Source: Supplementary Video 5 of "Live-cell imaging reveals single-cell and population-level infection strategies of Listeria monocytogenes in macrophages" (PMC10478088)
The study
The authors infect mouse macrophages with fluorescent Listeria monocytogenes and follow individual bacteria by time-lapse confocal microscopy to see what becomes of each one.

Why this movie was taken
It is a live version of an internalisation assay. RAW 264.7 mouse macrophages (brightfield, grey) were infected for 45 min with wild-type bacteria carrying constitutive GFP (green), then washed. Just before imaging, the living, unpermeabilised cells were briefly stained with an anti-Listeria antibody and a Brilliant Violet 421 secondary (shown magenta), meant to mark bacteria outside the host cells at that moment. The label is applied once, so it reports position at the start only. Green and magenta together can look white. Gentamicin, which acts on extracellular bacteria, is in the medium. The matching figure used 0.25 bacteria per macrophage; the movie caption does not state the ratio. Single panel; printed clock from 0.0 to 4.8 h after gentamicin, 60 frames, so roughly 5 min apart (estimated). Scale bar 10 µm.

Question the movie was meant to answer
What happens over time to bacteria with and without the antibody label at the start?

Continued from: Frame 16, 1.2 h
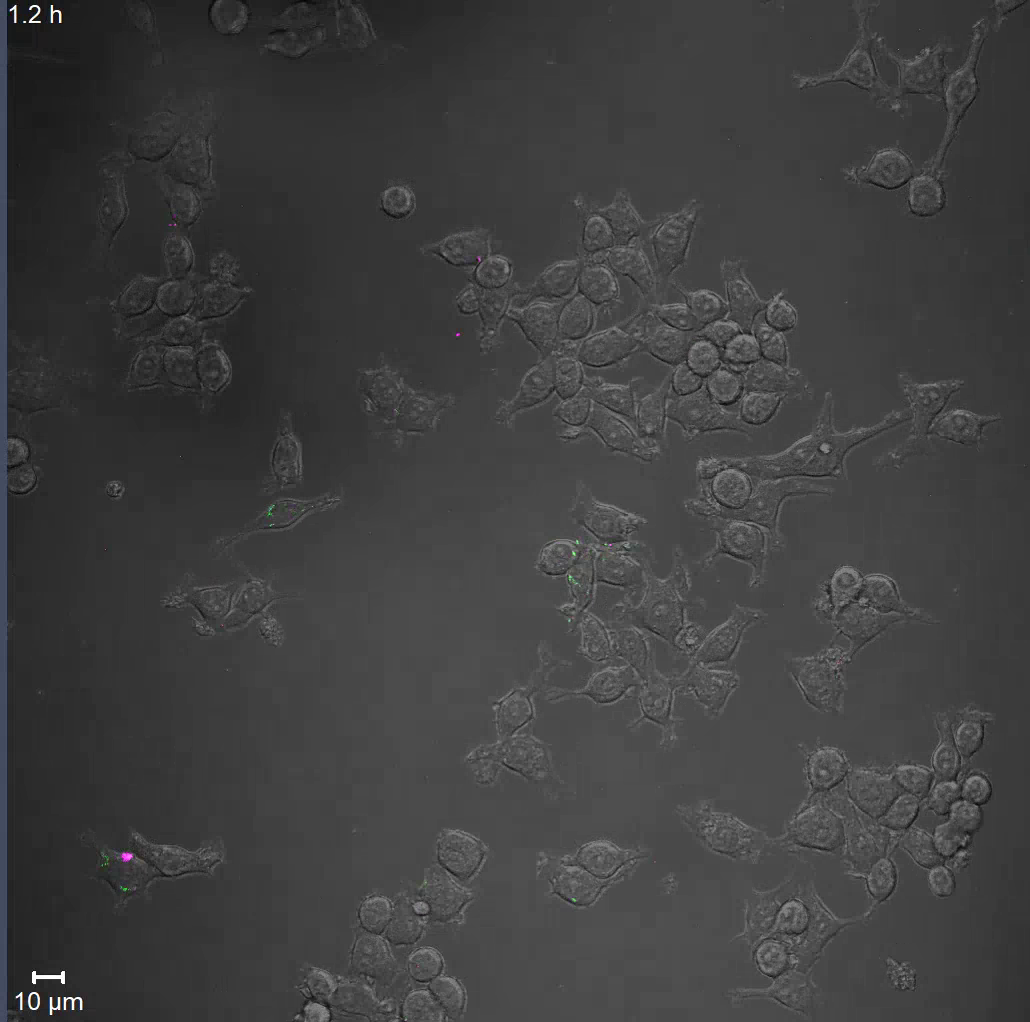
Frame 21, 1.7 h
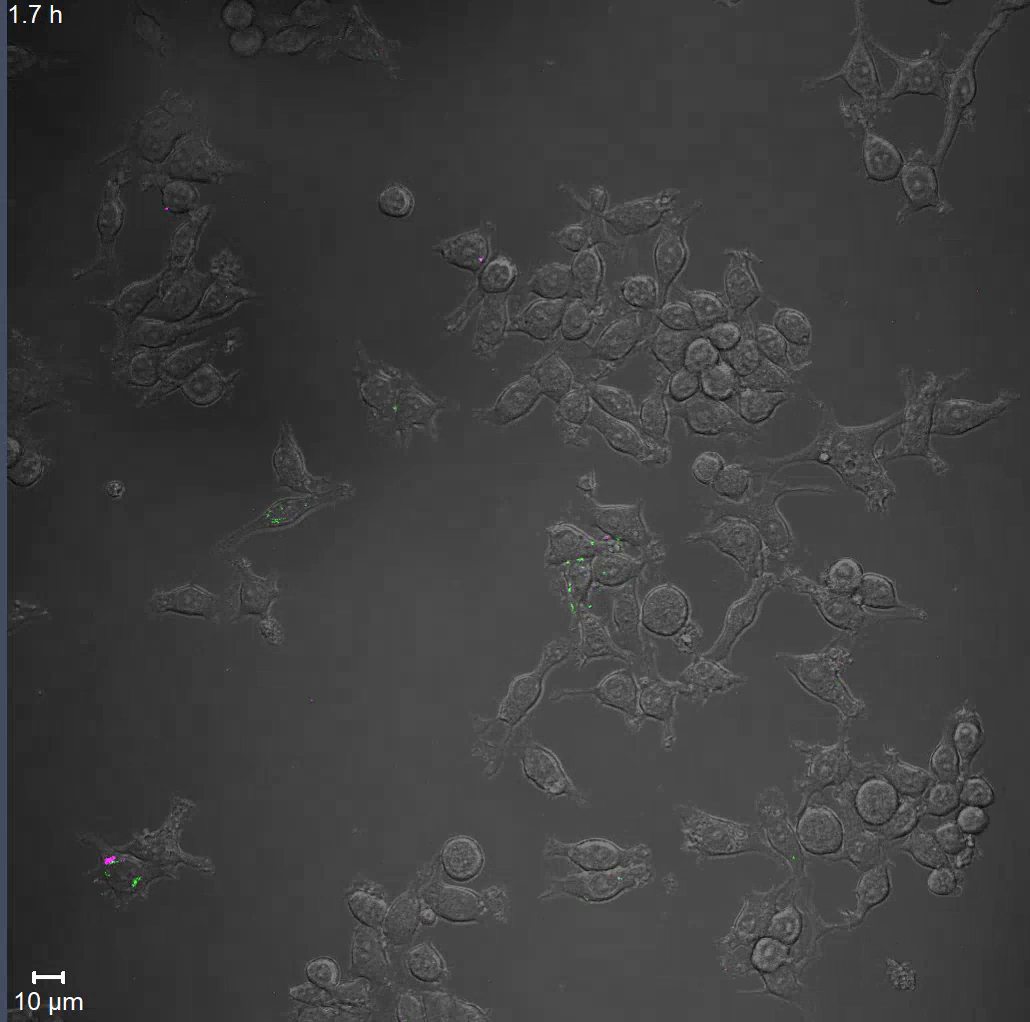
The established infections are still expanding, while most macrophages stay free of visible bacteria. Total GFP roughly doubles in the central and lower-left hosts, a gain large enough to support replication even allowing for focus. In the elongated macrophage, the bacteria form a growing cluster of perhaps five to eight spots at the rear side of the nucleus, but its total has barely passed the starting level, so growth there is later or slower. In the lower central cluster, GFP spots disperse, then form strings across several cells as the formerly rounded host flattens. Repeated rearrangement beyond one cell's outline fits cytosolic bacteria and possible spread to neighbours, though overlapping cells prevent proof.

In the pair beside the upper cluster, GFP comes and goes at the contact, at first with a trace of antibody beside it. Its dimming at 1.2 h was therefore probably focus, and these initially labelled bacteria persist without increasing. The antibody mass on the lower-left macrophage shrinks to about half its area by 1.7 h, while the GFP bacteria beside it form brighter clumps.

Bacteria-free macrophages keep cycling: a round cell divides by 1.3 h, and others, including one in the lower central cluster, round up, probably for mitosis.

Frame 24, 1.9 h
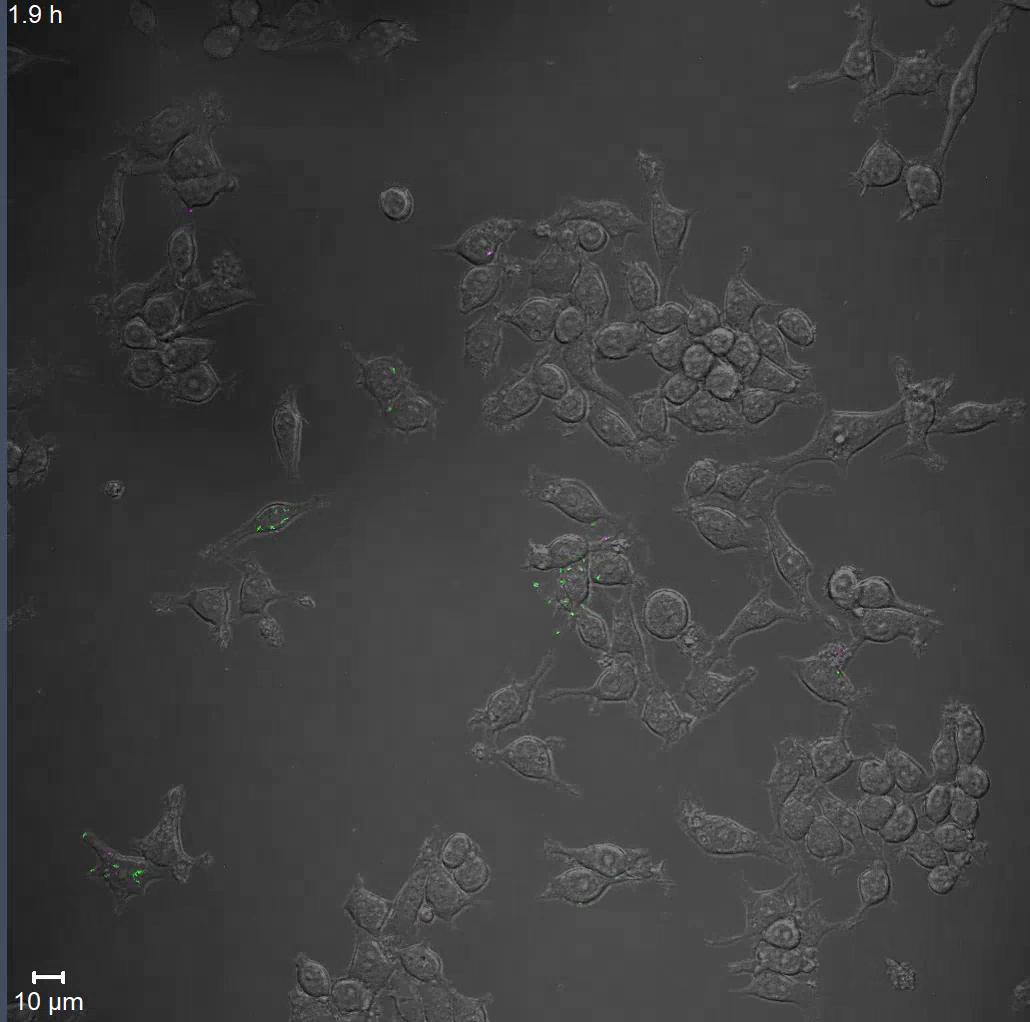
Intracellular *Listeria* are dispersing through their hosts rather than staying in compact phagosome-like groups. In the lower central cluster, the GFP strings break into clumps by 1.7 h, then into about a dozen spots by 1.9 h, some 5–10 µm beyond the clearest cell margin. They may lie in thin lamellae or in ActA-driven protrusions, so cytosolic motility gains support, but spread remains unproven. In the elongated macrophage, GFP spots lie along the cell periphery; its neighbour separates without visible bacteria.

The pair beside the upper cluster now shows two GFP spots about 12 µm apart, neither clearly antibody-labelled. Two bacteria were there at the start, so separation explains this without division.

In the lower-left macrophage, the antibody mass shrinks steadily to nothing while small antibody specks appear among the GFP bacteria inside the cell outline, and GFP spots spread to the cell edges. Uptake and breakup by the macrophage fits this better than detachment or a sudden focus change; the mass had no GFP, so it says nothing about bacterial killing.

Bacteria-free macrophages continue dividing: round cells in the lower-right and bottom clusters split, while the large one in the lower central cluster remains round.

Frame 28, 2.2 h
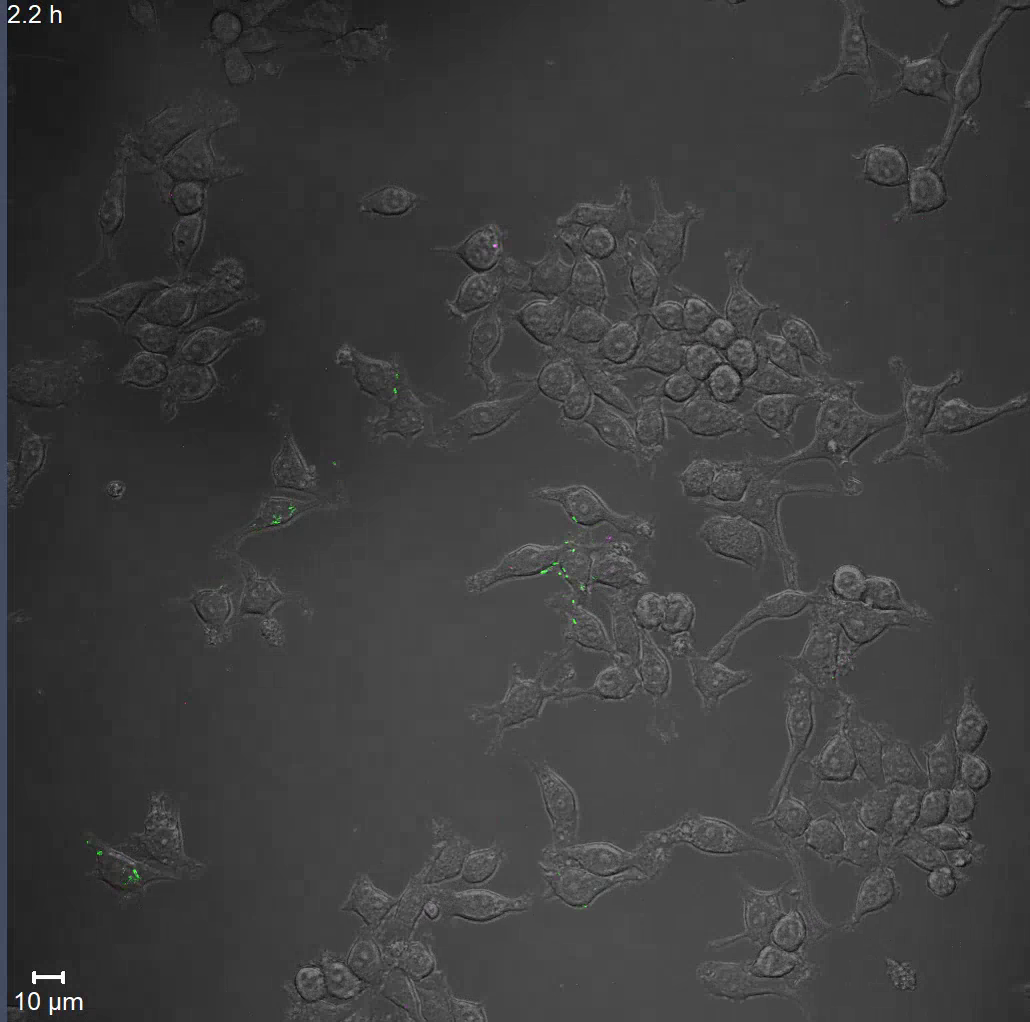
Intracellular *Listeria* are both multiplying and being repositioned. In the lower central cluster, the scattered GFP spots collect into a string along the cell contacts by 2.0 h, spread again, and by 2.2 h reach about 30 µm from the margin of the cell above to the one below. Total GFP there rises by about half in 20 min, too fast for growth alone, so some bacteria probably came into focus. ActA motility would explain the reach, but shifting, overlapping hosts still hide whether any bacterium has entered a neighbour.

A GFP spot appears near the tip of the elongated macrophage's process, then about 10 µm beyond it, with no clear cell around it. It may lie in a thin protrusion or have been released.

The initially labelled bacteria in the pair beside the upper cluster remain GFP-positive; their two spots draw together again to about 5 µm. The antibody-only spot bordering the upper cluster persists without visible GFP or multiplication, supporting a dead bacterium or debris. At the lower-right macrophage, weak antibody signal sits on a granular clump at the cell edge, probably stained cell debris, and fades there, while the cell's own GFP stays at one weak, intermittent spot.

The large round cell beside the infected cluster divides between 2.1 and 2.2 h, confirming mitosis.

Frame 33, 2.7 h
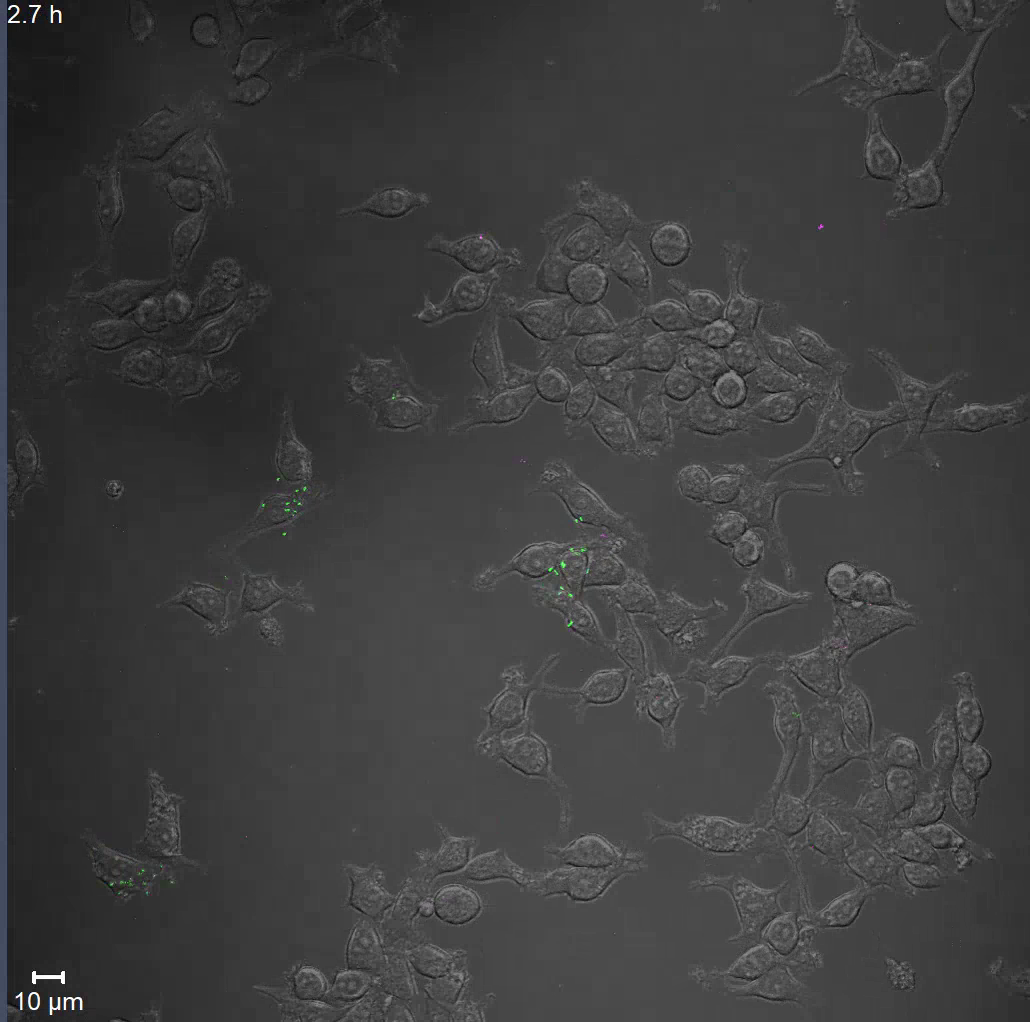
Intracellular *Listeria* are now associated with more than one macrophage in the lower central cluster, strengthening the case for spread. While the main GFP group scatters across the host by 2.4 h and regathers by 2.7 h, one spot stays at the lower edge of the cell above and another at the near end of the cell below, even as those cells reshape. The bacteria may have entered these neighbours or be held in protrusions against them; membrane is unlabelled.

In the elongated macrophage, the compact group opens into about a dozen spots, some reaching the touching neighbour. The lower-left clump also breaks into a row of small, dimmer spots. Dispersal fits cytosolic bacteria; growth probably continues, but focus limits counting.

In the pair beside the upper cluster, the initially labelled bacteria form a row of two or three GFP spots about 5 µm long at the contact, with faint antibody alongside. They survive, with at most one division. Antibody signal also reappears on the granular clump beside the lower-right macrophage by 2.4 h, so its fading was probably focus.

A visibly bacteria-free macrophage right of the infected cluster rounds by 2.3 h and divides by 2.7 h, as does one in the upper-left cluster.

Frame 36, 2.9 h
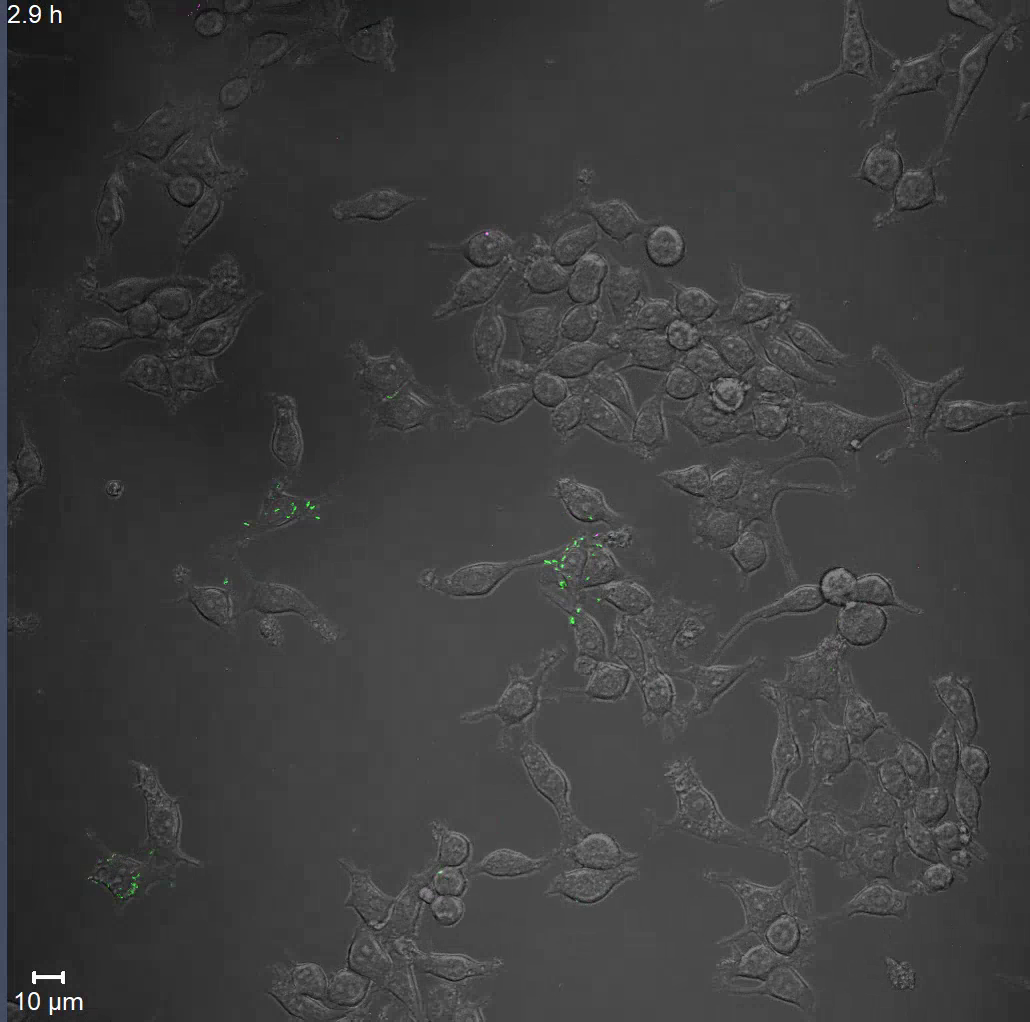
Intracellular *Listeria* now accompany two neighbouring macrophages as they leave infected hosts, the strongest sign so far that infection involves more than the original cells. In the central group, the cell above shortens and pulls away, opening a clear gap. One GFP spot lies within its outline in the intervening frames and near its rear by 2.9 h. In the elongated macrophage's neighbour, a spot sits at the base by 2.7 h and a weaker one lies in its body at 2.8 h after a gap has opened, though none shows at 2.9 h. A protrusion from the original host would be unlikely to follow a departing cell this way, so the bacteria are probably inside or firmly attached. Spread is likely, although separate early uptake remains possible. The central group's left neighbour also crawls away, but bacteria stay near the end of its stretched tail and its body remains clear.

GFP spots in the central group become more numerous, consistent with continued growth, but 15 min is too short to separate growth from dispersal.

Bacteria-free macrophages continue dividing: one in the upper cluster starts to cleave. A round cell in the bottom cluster splits, with a small GFP spot now beside one daughter, its origin unclear.

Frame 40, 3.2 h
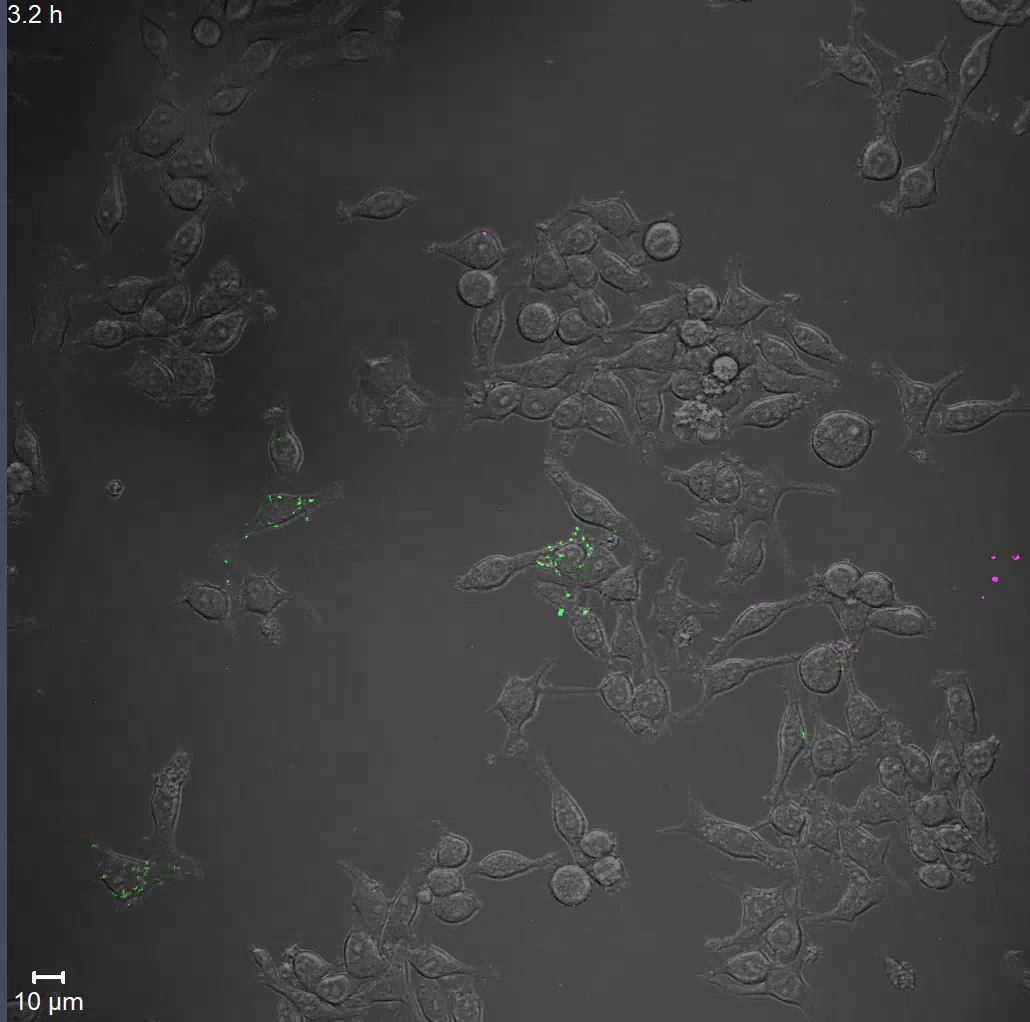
The initially labelled *Listeria* in the pair beside the upper cluster now drop out: their GFP row at the contact shrinks to one spot and is gone in the last frame. Killing or focus could explain this; they stayed GFP-positive for about 3 h without obvious expansion.

The case for spread holds. In the elongated macrophage's separated neighbour, a GFP spot lies inside the body in the last three frames. The infected central host stays intact, its bacteria spread around the nucleus and near the cell below, as expected for cytosolic bacteria. The macrophage above stretches back into contact with one or two GFP spots on its near side, one inside its outline just before the end, though overlap again blurs which cell holds them.

A rough, rounded, GFP-free cell in the upper cluster blebs vigorously and by 3.2 h has become separate bubbly masses. Apoptosis is likely, though blebbing cells seen earlier settled again and there is no death marker.

Both cells of the pair beside the bottom cluster round up for mitosis. One divides, and the other still carries a faint GFP spot at its edge. The lower-right macrophage rounds up beside its stained clump, with one small GFP spot and no multiplication. New antibody particles without GFP in cell-free space are probably loose material.

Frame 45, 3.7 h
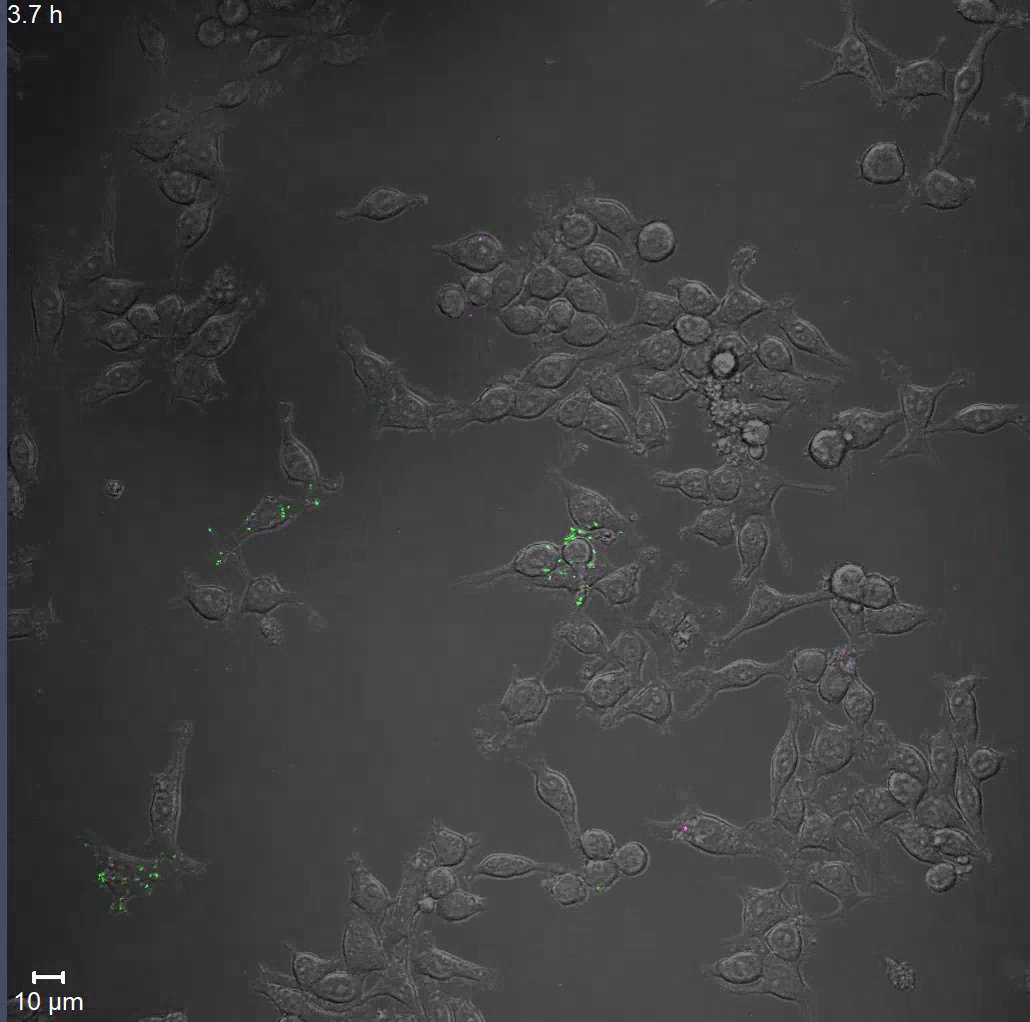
The infected central macrophage keeps its *Listeria* through another reshaping, which weakens the case for spread downward. Bacteria near the cell below draw up into the host's lower margin by 3.7 h, leaving that neighbour without visible GFP, while others bunch at the contact with the cell above as the host rounds. The left neighbour's body also presses in again, so apparent sharing may be overlap. In the elongated macrophage, bacteria now reach along its thin rear process and to the contact with its neighbour, fitting cytosolic dispersal. Total GFP shows no clear jump.

The second cell of the pair beside the bottom cluster divides by 3.4 h, leaving only traces of GFP, so the host of an initially labelled bacterium completes mitosis. The lower-right macrophage also splits by 3.6 h, with the stained clump left beside the daughters and its GFP spot no longer detectable, through killing or focus. Several GFP-free cells divide too, probably including the very large round one.

The blebbing cell breaks into a string of vesicles, strengthening apoptosis, still without GFP. The labelled bacteria of the pair beside the upper cluster do not clearly return. An antibody spot newly on a lower macrophage is probably captured loose material.

